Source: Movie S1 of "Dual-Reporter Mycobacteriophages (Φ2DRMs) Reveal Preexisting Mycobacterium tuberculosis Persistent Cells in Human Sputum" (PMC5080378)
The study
The authors build temperature-sensitive, TM4-based phages that carry fluorescent reporter genes into Mycobacterium tuberculosis, and use them to examine differences between individual cells, including under antibiotic treatment.

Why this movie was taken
It is part of the basic characterisation of the reporter phages. Log-phase M. tuberculosis (exact strain not stated for this movie) was trapped in a CellASIC ONIX microfluidic plate at 37°C. According to the methods, phage Φ2GFP10 was flowed in for 2 h, then replaced with 7H9 medium containing Tween 80, which inhibits further infection. No antibiotic is described for this experiment. The phage carries mVenus (shown green) under the phage L5 left promoter; green reports mVenus made in a cell. Single panel, apparently bright-field overlaid with green fluorescence. The printed clock runs from 00.04 to 23.33 hours; its exact zero relative to phage addition is not stated. The methods give imaging every 15 min; this file has 36 frames, roughly 40 min apart by the clock. No scale bar.

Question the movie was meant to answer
Does green fluorescence in the cells change after exposure to the reporter phage, and if so, when and how?

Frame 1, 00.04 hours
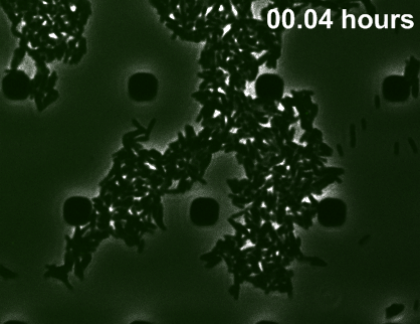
Mycobacterium tuberculosis grows here as short rods that stick to one another, and the cells already form dense, branching clumps between the chamber's support pillars, with a few loose rods nearby. The clumping fits what is known of the species: a waxy, mycolic acid-rich envelope makes cells adhere, and slow division (roughly once a day in good medium) keeps daughters together.

The phage must cross that envelope. TM4-type phages bind the surface and inject DNA, and the host's own RNA polymerase and ribosomes then make mVenus from the L5 left promoter. Because the phage is temperature-sensitive, it should not complete its lytic cycle at 37°C, so an infected cell can act as a reporter instead of bursting. Signal therefore requires adsorption, injection, transcription, translation and fluorophore maturation, and a dark cell could have failed at any of these steps. Tween 80 later blocks new adsorption, which should limit infection largely to the exposure period.

At this point the cells have made essentially no detectable mVenus. Their bodies are dark throughout the clumps, apart from perhaps one very faint speck, and the brilliant patches between them are transmitted light through gaps. This gives a low baseline, though the clock's unstated zero leaves open whether phage has already bound.

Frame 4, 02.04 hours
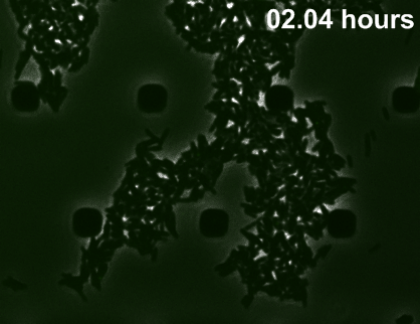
The bacteria remain in the lag before visible reporter expression: two hours on, nearly all cell bodies still lack detectable mVenus. The faint speck noted at the start persists in the same part of the clump, beside a pillar, without clearly brightening. A second, comparably weak point in the bridge between clumps is too slight to call an onset.

This silence does not show that phage failed to infect. Adsorption and DNA injection are invisible here, and transcripts and newly made, still-immature mVenus could be building up below detection. Slow phage penetration into packed clumps could also add delay.

The cells show no obvious growth or lysis, as expected over a small fraction of a roughly day-long division cycle. The clumps shift slightly relative to the pillars while keeping their internal arrangement, so the cells hold together as a cohesive mass, probably nudged by medium flow; a protruding rod and a few loose ones change position or disappear, being less firmly held.

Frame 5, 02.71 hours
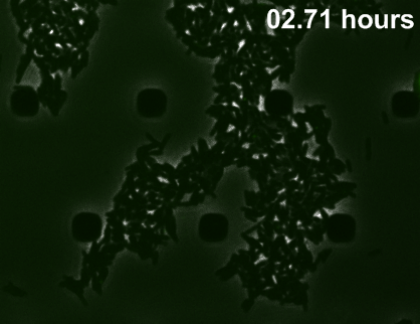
The first bacterium has probably begun making detectable mVenus: a rod beside the far-right pillar, partly outside the field, now glows faintly but distinctly along its visible length, where a dark rod lay forty minutes earlier. A different cell could have drifted into this spot, so later frames must confirm the onset. If it is the same cell, phage DNA has entered, the L5 left promoter is being transcribed, and enough mVenus has matured to rise above background.

Nearly all other cells remain dark despite the same nominal exposure, so any response is starting unevenly. This cell may have met phage sooner outside the packed clumps, received more genomes, or been more active in transcription and translation; the movie cannot separate these. Two new points in the main clump's trunk stand clear of the noise, but each is a compact dot that does not trace a rod, and the earlier one in the bridge is no longer evident, so such dots are not yet evidence of expression. The clumps show no clear growth or lysis.

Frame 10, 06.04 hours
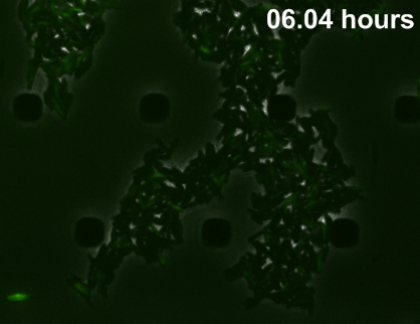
The phage-carried reporter is now active in many bacteria, though still a minority, and they switch on one after another rather than together. Single rods at the upper clump's edge and in the left arm begin glowing near 3.4 hours; a loose body at lower left, probably two or more rods, and the tip of the left arm follow by about 4 hours, and scattered rods in the upper-left clump by 5 to 6 hours. By 6.04 hours detectable signal covers about a fifth of the upper-left clump but under a tenth of the main one. The loose body brightens steadily to become the strongest source. mVenus is usually stable, so each cell probably accumulates it as synthesis continues.

The spread of start times probably combines differences in phage access, genome dose and host expression capacity; late onset need not mean late infection. Neighbours within one clump differ, so access from outside cannot explain everything.

The far-right rod stayed bright at the edge of the field, supporting its early onset. The brightest dot in the trunk behaves differently: it shifts by about a rod's length between 4.71 and 5.37 hours while the rods around it hold still. It is therefore not a rod fixed in the clump, and may be a loose fragment or debris. The glowing cells keep their shape without visible lysis, consistent with a blocked lytic cycle.

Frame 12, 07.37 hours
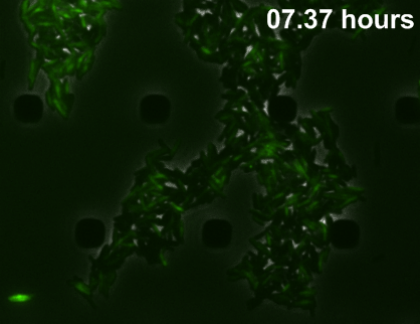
Reporter expression is now spreading and strengthening together: cells already switched on keep adding mVenus while neighbours cross the detection threshold. The upper-left clump leads, with most of its rods glowing and a larger rise in the second forty minutes than in the first, while only about a fifth to a third of the main clump is lit. There, more rods light up at the junction and along both arms, including the bent rods protruding from the left arm, which were almost dark at 6.04 hours. The medium background does not brighten, so this is synthesis within cells. Some of the junction's glow may be overlapping cells adding their light.

The clumps differ as units, perhaps through local phage dose or shared ancestry and physiology. Yet a dark rod still sits against bright ones at the upper-left clump's lower tip, and faint loose rods on the right stay dark despite open access to medium. Exposure alone therefore seems insufficient; missed infection, low expression or poor viability could explain them. No glowing cell visibly lyses.

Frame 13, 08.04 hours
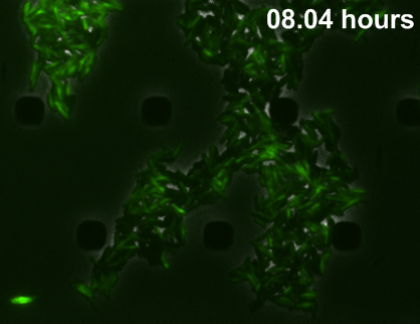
The infected bacteria keep accumulating mVenus, and this interval's clearest rise is in the main clump, which had lagged behind the upper-left one. Rods along the trunk's flank below the pillar, almost dark forty minutes ago, now show faint whole-body signal. The junction and the fan of rods to its right brighten while keeping the same arrangement, so their gain reflects new protein rather than cells piling up. Because mVenus is probably lost slowly and division dilutes it little at this growth rate, even a steady trickle of synthesis would raise the signal this way.

The gain is graded: weak rods lie among strong ones, and the upper-left clump remains ahead. The late group may be catching up, or may simply express less; only their eventual levels can tell.

A small bright point beneath the junction has nearly faded, so not every such speck marks a lasting expressing cell. The loose rods on the right stay dark, and no glowing cell visibly bursts.

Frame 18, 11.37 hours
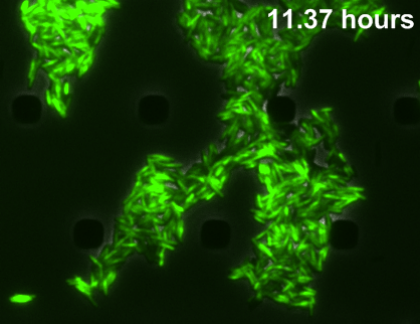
The bacteria have moved from patchy to population-wide reporter expression: most rods in every clump now contain abundant mVenus, and most of the main clump had already crossed the detection threshold by about 8.7 hours. The rise is steady rather than a sudden burst, as expected if synthesis continues and stable protein accumulates. Much of the late group has caught up: the right arm's lower half, weak at 8.04 hours, now shines strongly, so its delay did not mean lasting low expression. Rods inside the packed masses glow too, so the clumps did not permanently exclude phage.

Cells still differ. The upper trunk lags, some rods beside the central pillar and along the right flank stay dim, and faint loose rods on the right remain dark. Little of the clump area has yet reached the display limit, and the upper-left clump is still brightening at much the same pace, so the early group has not finished synthesis. The core of the loose body at lower left is at the limit, so its slower rise is harder to interpret.

The left arm's protruding rods fold against the clump around 10 hours, probably through adhesion or flow. Glowing cells keep their outlines without visible lysis, and clump growth is slight at most.

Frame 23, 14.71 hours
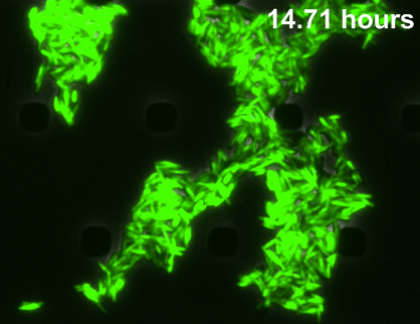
Nearly all the infected bacteria keep building up mVenus, ten hours or more after the first cells lit. The upper trunk, which lagged at 11.37 hours, now holds strongly glowing rods, so it too was delayed rather than unable to express. About a fifth of the main clump's cell area, and more of the upper-left clump's, has reached the display limit, which hides further gains there. The medium background darkens abruptly at 13.37 hours, but the glowing rods rise by only their usual step, so the sharper contrast there is an imaging change and not a burst of synthesis.

Rods along the right flank near the central pillar remain dimmer, and a faint loose rod farther right stays dark, so heterogeneity persists.

The loose body at lower left becomes narrower at 13.37 hours and loses about a quarter of its bright core within one forty-minute interval, while cells elsewhere brighten. It then stays stable. It may be a pair that lost a member or rolled over; leakage or lysis of one member cannot be excluded. The junction's bright patch also resolves into separate rods, supporting cell overlap there. The clumps barely grow, and no clear burst appears.

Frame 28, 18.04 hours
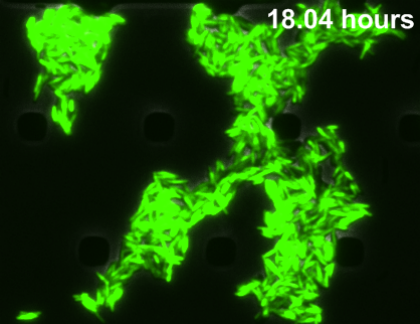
The infected bacteria are approaching a steady load of mVenus. About a third of the clump area is at the display limit and cannot report further change, but the many rods still below it slow down: they gain roughly a fifth by about 16.7 hours, then stay nearly level to 18.04. Over the same three hours the left arm, the right arm's inner side and the upper-left clump fill in a little more, while cell arrangement stays almost unchanged. In the readable cells synthesis has therefore probably slowed or come close to balancing loss; the movie cannot say which.

Rods on the right flank near the central pillar still glow visibly less than their neighbours. Persisting this long, their lower level looks less like delay alone and probably reflects weaker expression or fewer phage genomes.

The loose body at lower left keeps its shape and strong signal, which argues against progressive leakage after its earlier change. No glowing cell visibly bursts.

The clumps have still barely expanded. Uninfected M. tuberculosis H37Rv on agar doubles in about 23 hours (PMC7263823), so similar cells should have gained noticeable mass by now. Growth is probably slowed, perhaps by phage burden or chamber conditions; without an uninfected control, the cause is unknown.

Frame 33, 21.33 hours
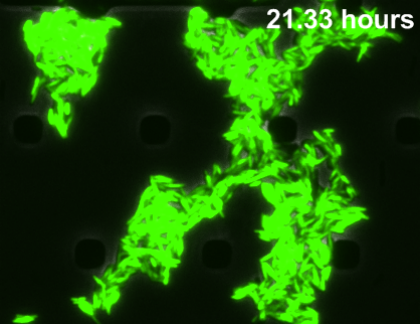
The infected bacteria add little further mVenus signal, and what they add comes early in this interval. Cells below the display limit brighten by roughly 12 to 20 per cent between 18.04 and 19.37 hours, then stay level to 21.33. The rise is similar on the dim right flank, the trunk and both arms, and somewhat smaller in the upper-left clump. Renewed or continuing synthesis could produce it, but a gain shared so widely, after more than an hour of almost no change, may equally come from a small change in focus or illumination. The level stretch that follows suggests that synthesis has slowed or is balanced by loss in these readable cells; saturated neighbours cannot show what theirs is doing.

The right flank's rods rise in the same proportion as the rest, so they are not catching up. They keep their lower level, which still fits weaker expression or fewer phage genomes.

The loose body at lower left stays bright and intact, and no glowing cell visibly bursts. Clump outlines do not visibly expand, so population growth contributes little to the signal.

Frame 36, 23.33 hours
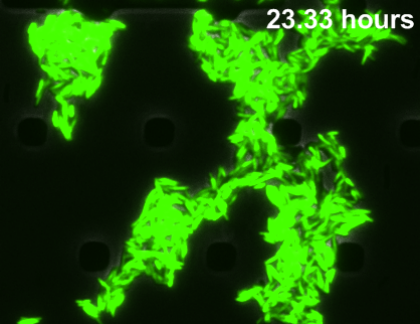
The infected bacteria now hold a high, nearly steady load of mVenus, with no clear change over these last two hours. Rods below the display limit, on the right flank beneath the central pillar and along the bridge to the left arm, keep much the same signal, extending the level stretch that began near 19.4 hours. Synthesis has probably slowed or come to balance loss in these cells; the saturated ones cannot tell us.

The clumps shift together with the pillars, so the field drifted rather than the cells moving; the loose body at lower left is only being cropped. A faint rod to the right, followed from the first view, still lacks detectable mVenus and has not lengthened over 23 hours; it may be dead or dormant, uninfected or non-expressing.

Overall, expression began unevenly about three hours into the clock, reached most of the upper-left clump by about 7 hours and most of the main clump by 8 to 9, and persisted without visible bursting, as expected if the phage's lytic cycle is blocked at 37°C. Neither the outlines nor the spacing of landmarks inside the main clump expanded, so the bacteria made reporter protein without visible growth.

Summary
*M. tuberculosis* rods, held in clumps by their adhesive, waxy envelope, become reporters when phage DNA enters and their own transcription and translation machinery makes mVenus from the L5 left promoter. Entry itself is invisible here; only accumulated, mature mVenus is seen. The cells were essentially dark at 0.04 hours and nearly so at 2.04. A far-right rod probably lit first at 2.71 hours, others followed from about 3.4, and by 6.04 a scattered minority glowed, a loose body at lower left most strongly. Most of the upper-left clump was lit by about 7 hours and most of the main clump by 8 to 9; every clump shone by 11.37. Late groups largely caught up, so many weak cells were delayed rather than unable to express. In cells below the display limit, signal rose fast to about 13 hours and more slowly to about 16.7, stepped up slightly and everywhere by 19.4, then stayed level to 23.33. Clumps did not measurably expand and no glowing cell visibly burst, consistent with a lytic cycle blocked at 37°C, as known for the related TM4 phage phAE87 (PMC2654538).

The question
Yes: fluorescence rises from essentially none to strong signal in most cells. The movie answers clearly that it changes, and largely when and how. The 0.04 and 2.04 hour frames give the dark baseline, 2.71 to 6.04 the staggered onset, 8.04 and 11.37 the spread and graded strengthening, and 18.04 and 23.33 the sustained high signal. Because the clock's zero relative to phage addition is unstated, the true lag is unknown. Over a third of the cell area ends at the display limit, so levels there are hidden; the remaining cells show a late levelling-off, though the small rise at 18 to 19.4 hours may be partly an imaging change. The background step at 13.37 hours is not a burst of synthesis. Without a phage-free control, attribution to the phage rests on the dark start and the experimental design; in earlier work, GFP-phage-infected *M. tuberculosis* was readily told from mock-infected cells (PMC2654538).

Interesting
1. Whole clumps differ in timing: the upper-left clump is mostly lit about an hour or more before the main clump. Local phage dose or shared ancestry and physiology could explain this. I am confident of the difference, not its cause. Labelled phage, plus lineage tracking of cells before infection, would separate them.

2. Clumps do not measurably expand over 23 hours: landmarks inside the main clump keep their spacing to within about 2 per cent, although uninfected H37Rv on agar doubles in about 23 hours (PMC7263823). Early phage products or the cost of expression may stop growth without lysis; several TM4 proteins are toxic when expressed in *M. smegmatis* (PMC10269906). Chamber stress is an alternative. I am confident of the lack of spread in the plane, unsure why. Parallel chambers with no phage, or with the same reporter on a non-phage vector, followed by regrowth counts, would test this.

3. One loose rod on the right can be followed through the whole movie, stays dark despite open access to medium, and does not lengthen. It may be dead or dormant, uninfected or non-expressing; its lack of growth fits a dead or dormant cell but, since the glowing clumps did not grow either, does not prove it. I am confident of the observation. Viability dye and in situ detection of phage DNA would distinguish these.

